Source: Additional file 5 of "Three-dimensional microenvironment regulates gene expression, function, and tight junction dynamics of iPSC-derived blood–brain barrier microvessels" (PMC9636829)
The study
The authors grow brain microvascular endothelial-like cells (iBMECs), made from human WTC induced pluripotent stem cells, as a lining inside 150 µm wide channels in a collagen I-based gel with flow. They film the cell layer in undisturbed vessels and after physical or chemical injury.

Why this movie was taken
It is the physical injury case. A laser (750 nm, 90 s) was aimed at a small block at the bottom plane of the microvessel to ablate an area of about 5–10 cells. Green (label WTC-ZO1) is EGFP-tagged ZO1, a tight junction scaffold protein, which outlines cell borders. Single panel, live fluorescence imaging; the vessel runs left to right. The printed clock goes from 00:28 to 02:13 (hh:mm), 22 frames, 5 min apart. What time zero marks is not stated; it is probably the ablation. Scale bar 100 µm.

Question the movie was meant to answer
What happens over time to the injured site and to the shape, size and position of the surrounding cells?

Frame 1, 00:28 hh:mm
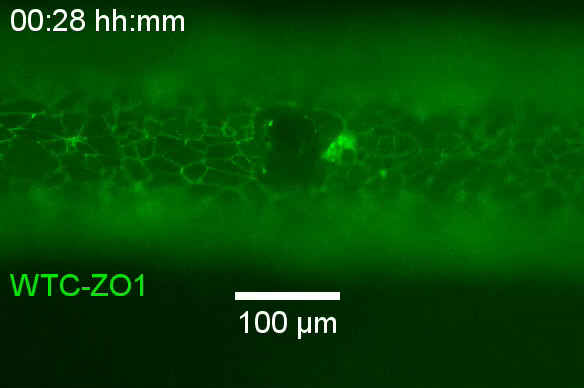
The iBMECs form a single-layered tube against the collagen gel, and their tight junctions seal the gaps between neighbours so that solutes must cross the cells rather than slip between them. ZO1 sits on the inner face of these junctions and ties claudins and occludin to the actin cortex, so EGFP-ZO1 traces each cell's border and marks where the seal is continuous. Only the vessel floor is in focus, because the walls curve out of the plane.

The experiment asks how this lining copes with losing a patch of cells: whether neighbours stretch, crawl or pull together over the gap, and whether junctions re-form there.

At 00:28 the barrier is locally broken. The ZO1 border of the surviving cells encloses an area up to about 85 µm along the vessel and 75 µm across, in keeping with the loss of several cells. The darkest core is shorter, about 55 µm along the vessel, and a strip as bright as cell bodies separates it from the ZO1 border on one side. That strip could be cell fronts already spreading past their junctions or scraps of cut cells. Bleaching of EGFP by the laser could add to the darkness; cells moving in would argue for a true gap. A bright clump at one edge is probably a collapsed dying cell or its debris. Beyond the margin the polygonal network persists, so the damage looks confined. Some cells beside the gap are elongated toward it, perhaps an early response, though one frame cannot show whether they were already that shape.

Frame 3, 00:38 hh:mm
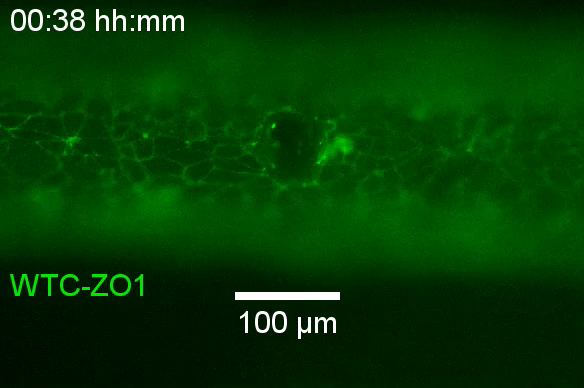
The neighbouring iBMECs have begun to close the breach, and they do it from both sides along the vessel axis. Between 00:28 and 00:38 the ZO1 border of the wound narrows from about 85 to just over 60 µm along the vessel but hardly changes across it. Junctions behind it shift inward by about 5 µm on each side, so the sheet moves at about 0.5 µm/min, while the rim itself moves faster, up to about 1.5 µm/min on the side with the clump. Ten minutes is too short for division to fill the space, so the existing cells are probably spreading or being pulled in while still joined to the sheet. Moving junctions also argue against bleaching as the sole cause of the darkness.

EGFP-ZO1 now marks parts of the wound margin more clearly, in patches rather than a complete ring. On the slower side a strip about 15 µm wide and as bright as cell bodies still lies inside this margin, so cell fronts may be reaching ahead of their junctions. In other epithelia, crawling lamellipodia and a contractile actomyosin cable often share the work and leave the actin at the edge discontinuous (PMC4309897); with no actin label, this movie cannot separate them. The bright clump stretches along the margin, probably dragged or deformed by the advancing cells.

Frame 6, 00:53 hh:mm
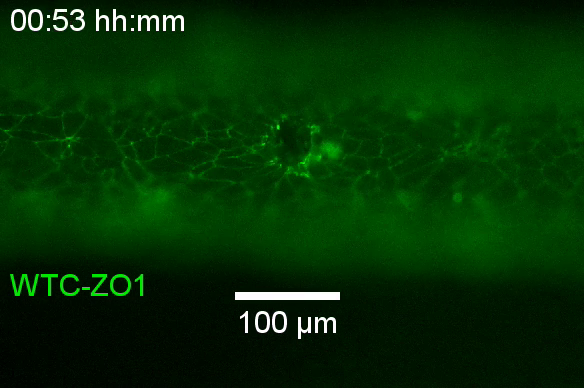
The iBMECs are now drawing the wound in from all around. Between 00:38 and 00:53 its ZO1 border shrinks from about 62 by 74 µm to roughly 46 by 54 µm, losing close to half the enclosed area. The side margins have slowed, while the margins facing the vessel walls now advance, so the hole shrinks without becoming rounder.

Neighbouring cells lengthen toward the gap, and their junctions converge on it like spokes, even a few cells back along the vessel. This suggests that the sheet is under tension and stretching while its cells stay joined. One such cell, about 90 µm from the wound's centre, is first drawn out toward the gap and then narrows to a thin sliver by 00:53. It is probably being constricted or squeezed by its neighbours. The clump shifts inward with the margin, so it is probably attached to the sheet.

EGFP-ZO1 gathers into bright clusters around the rim, probably as junctions left without partners are crowded onto a shortening edge; sharper focus may contribute. The darkest core is now clearly smaller than the area inside these clusters. Radial stretching fits a contractile purse string, while cell-bright strips between the clusters and the core fit cell fronts crawling ahead of their junctions, so both may act. The barrier remains open.

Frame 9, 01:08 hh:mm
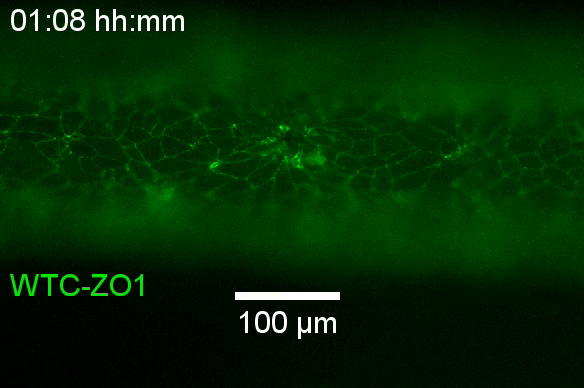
The iBMECs have pulled the wound nearly shut. The gap shrinks from roughly 30-35 by 40-45 µm to about 20 by 20 µm, and its core, about 30% darker than the cell bodies at 00:53, is only about 10% darker by 01:08. A small opening may remain, or a thin cell sheet without ZO1 may already be spreading across it.

Neighbouring cells are now long wedges with narrow tips at the rim, forming a rosette, and junctions farther back also shift inward. Their rim-facing edges are probably contracting while their bodies stretch, so few or no new cells are needed. The bright ZO1 clusters draw together as the perimeter shortens, which favours a purse string, though the fading core suggests that cell fronts also crawl ahead.

The cell that had narrowed to a sliver collapses within five minutes to a bright ZO1 ring about 10 µm wide at 00:58, then condenses toward a point. It drifts about 10 µm toward the gap, to about 75 µm from its centre, with junctions converging on it. This is probably a cell losing its apical surface and perhaps being extruded, whether from laser damage, stretching or ordinary turnover; cells in the study's undisturbed vessel collapse to bright ZO1 points in a similar way. On the other side, about 145 µm from the wound, ZO1 also brightens where several stretched junctions meet.

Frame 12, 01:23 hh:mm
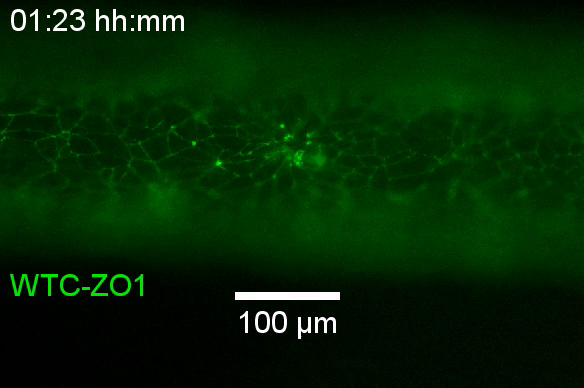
The iBMECs are finishing the closure, but more slowly. The ZO1 clusters on opposite sides draw to about 20 µm apart, while the centre between them, still slightly darker than the cell bodies at 01:08, matches them by 01:13-01:18. A thin cell sheet without ZO1 has probably covered it, so cells may meet before their junctions do; glow from the nearby clusters could also brighten so small a space. The remaining edge is short and packed with cell tips, so crowding or stretched neighbours pulling back may now resist contraction. Wedge-shaped cells still point at the centre, so the sheet has not yet relaxed. Some ZO1 clusters move inward while one bright spot just outside stays put, perhaps junction material detached from the rim.

The ring about 70 µm away has condensed to a compact point where several junctions meet, and its inward drift has stopped. This fits a cell that has nearly lost its apical surface, although extrusion itself is not visible. An existing junction vertex nearby brightens abruptly at 01:23, possibly a second constriction or local ZO1 crowding. On the opposite side the ZO1-rich meeting point about 145 µm away peaks around 01:13 and then fades, as do the junctions around it, probably from focus drift, so this is not good evidence of junction loss.

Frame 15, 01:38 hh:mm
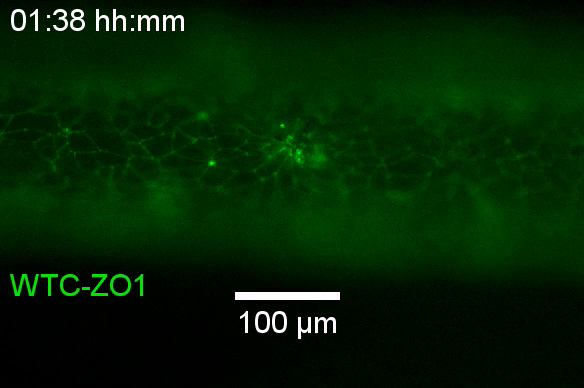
The iBMECs have brought the wound edges almost together, and the work is shifting from closing a hole to settling a crowded seam. The main ZO1 clusters on opposite sides draw from about 23 to 19 µm apart, and the space between them fills with smaller clusters, leaving only dark spots a few micrometres wide. Cell tips now probably meet there, where new tight junctions could form, but clustered ZO1 is not yet a clean cell-to-cell border and does not show that the seal is restored. Neighbouring cells still radiate from this centre, so their shapes have not recovered.

The condensed ZO1 point beside the wound reverses, moving about 6 µm away while the clump and the stationary spot at the rim hold position. The wound's pull has probably eased, letting stretched cells recoil, although contraction farther back could also draw it away. The second bright vertex dims at 01:28, brightens again at 01:33 and dims by 01:38. This flicker fits brief ZO1 crowding or small focus changes better than a steadily constricting cell.

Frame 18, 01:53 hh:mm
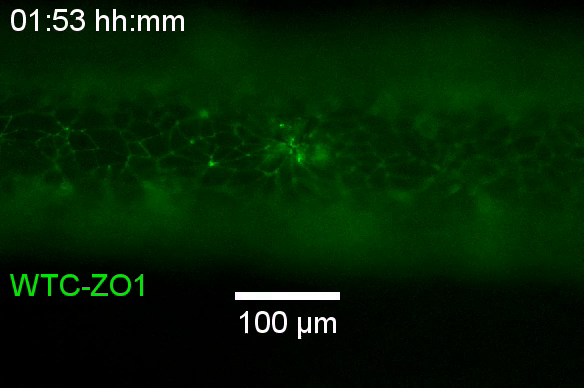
The iBMECs have largely stopped moving inward and appear to be consolidating the closed site. The separate ZO1 clusters draw slightly closer, to about 17 µm apart by 01:43-01:48, and join into a short, irregular seam about 20 µm long, with only small dark spots between them. Cell tips meeting there are probably exchanging edges left without partners for new cell-to-cell contacts, and excess ZO1 may be merging or being cleared. The seam is still clumped rather than a thin polygonal border, so a tight seal is not shown. Neighbours remain long and radially arranged: closing the gap was fast, but regaining cell shape is slow.

The condensed ZO1 point beside the wound holds its position, so the outward recoil seen earlier has not continued and tension across the sheet is probably near balance. The nearby vertex brightens once more at 01:48, again without becoming a lasting focus.

About 210 µm from the wound, several junctions still meet at a bright ZO1 vertex that has been there since 00:28. Such meeting points therefore also exist far from the damage, and this one shows no collapse now.

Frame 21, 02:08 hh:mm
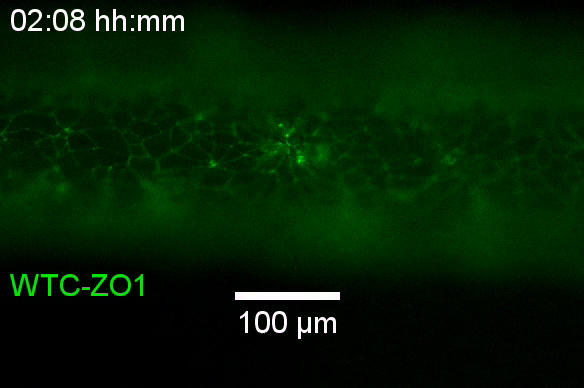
The iBMECs keep the wound covered, but the crowded seam now begins to loosen. Its two main ZO1 clusters, about 19 µm apart at 01:53, separate to about 26 µm by 02:08, and between them ZO1 thins into a curved line by 02:03. A smaller cluster at the edge also moves outward by about 5 µm. The centre stays at least as bright as the cell bodies, so the lining has probably not reopened; more likely the contacts formed there are lengthening as contraction eases. Small dark spots remain among the clusters. They could be pinholes or simply cell tips without ZO1, and only a tracer leak test could tell whether the seal holds.

On the side with the clump, junctions roughly 40-120 µm from the wound drift outward by about 3 µm, while the clump and the stationary spot barely move. This fits partial recoil of the stretched sheet, though most neighbours are still long and aimed at the seam. The condensed ZO1 point on the other side stays within about 2 µm but dims and spreads by 02:08, so its junction material may be dispersing.

About 150 µm from the wound, a patchy ZO1 cluster appears at 02:08 close to where the junction meeting point faded after 01:23. It could be a constricting cell, attached debris or that site returning to focus, and one time point cannot decide.

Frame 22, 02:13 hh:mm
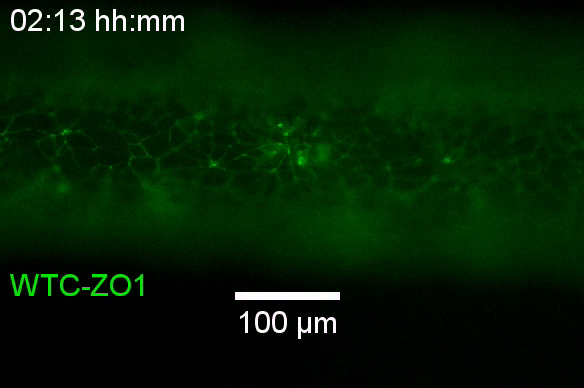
The iBMECs end the movie with the wound covered and its seam still loosening. In these last five minutes the two main ZO1 clusters move apart again, from about 26 to 29 µm, and the ZO1 between them becomes fainter, while the centre shows no return of the dark gap. Neighbouring cells are still long and aimed at the site. Closure of the visible gap took about 45-50 minutes from the first frame, while recovery of cell shape and a clean junction network had not occurred by 02:13. Shape recovery probably needs slower junction exchange and cell rearrangement, and the lengthening seam may be its start.

About 150 µm from the wound, the patchy ZO1 cluster condenses from roughly 20 µm to a brighter point about 10 µm across, shifting only about 2 µm. Its persistence makes passing debris unlikely. It resembles the earlier cell that collapsed beside the wound, so a cell is probably constricting its apical surface, although attached debris or a focus change remains possible. A link to the injury at that distance is unproven, since similar collapses occur in the study's undisturbed vessel.

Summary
The iBMECs form a sealed tube in which tight junctions, marked by EGFP-ZO1, join each cell to its neighbours. At 00:28 surviving junctions enclose a wound up to about 85 by 75 µm, with a dark core about 55 µm along the vessel. The neighbours close it while staying joined to the sheet, first mainly along the vessel axis (00:28-00:38), then from all sides. The ZO1 border is about 62 by 74 µm at 00:38 and 46 by 54 µm at 00:53. The dark core shrinks inside it and matches the cell bodies by 01:13-01:18, while ZO1 clusters at the rim are still about 20 µm apart. Cells lengthen into wedges. This fits contraction of the wound edge pulling on a stretchable sheet, with cell fronts probably crawling ahead of the junctions, but actin is not labelled. The clusters meet in a crowded seam, closest at 01:43-01:48 (about 17 µm), then move apart to about 29 µm by 02:13 without the dark gap returning. Closing the gap was much faster than remodelling the sheet, which has only begun.

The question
The movie answers this partly. It is clear that the visible gap closes, mostly between 00:28 and 01:18, and that neighbours move inward and lengthen toward it (00:53, 01:23). The rosette loosens after 01:53 but persists to 02:13, so original cell shape does not return. Cell size is less certain: existing cells probably spread to cover the lost area, and I saw no clear division, but areas were not measured across the sheet and focus is uneven. One neighbour clearly loses its apical area, from about 340 µm² at 00:28 to a ring about 10 µm wide at 00:58. The movie has no pre-injury frame and starts at 00:28, so early responses and starting shapes are missing. It cannot show whether the barrier is sealed, because ZO1 at the site stays clumped with small dark spots.

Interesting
1. A neighbour about 90 µm from the wound's centre is stretched, narrows to a sliver and collapses to a ZO1 point (00:38-01:23); another focus about 150 µm away condenses at 02:08-02:13. Cells may be constricting their apical surfaces or being extruded. In the study's undisturbed vessel two cells collapse in a similar way, so injury is not required. Earlier work on such cells identified apoptosis by marked contraction and detachment over 20-40 minutes (PMC5543552). Confidence is high that the first cell's apical outline collapses, low for the second focus and for any link to injury. Side-view imaging with membrane and caspase markers, with collapses counted in injured and uninjured vessels, would test this.

2. The sheet seems to give back some of its pull after closure. The first point drifts toward the wound, then about 6 µm back by 01:38; later the seam lengthens and junctions on the other side drift outward by 3-4 µm. Tension may ease before cells rearrange. In cultured keratinocytes, inward traction peaks at closure and then weakens but persists (PMC4309897). Confidence is moderate. Tracking many junctions and cutting some by laser to measure recoil would test it.

3. The centre fills to cell-body brightness while the ZO1 clusters are still about 20 µm apart. Basal cell fronts may cover the gap before apical junctions meet, as when epithelial cells extrude a dying neighbour: lamellipodia seal the base early and apical contraction finishes (PMC7810754). Confidence is low to moderate, as glow from the clusters could add light. Labelled actin and membrane in side view, with Rac or myosin inhibited, would test it.

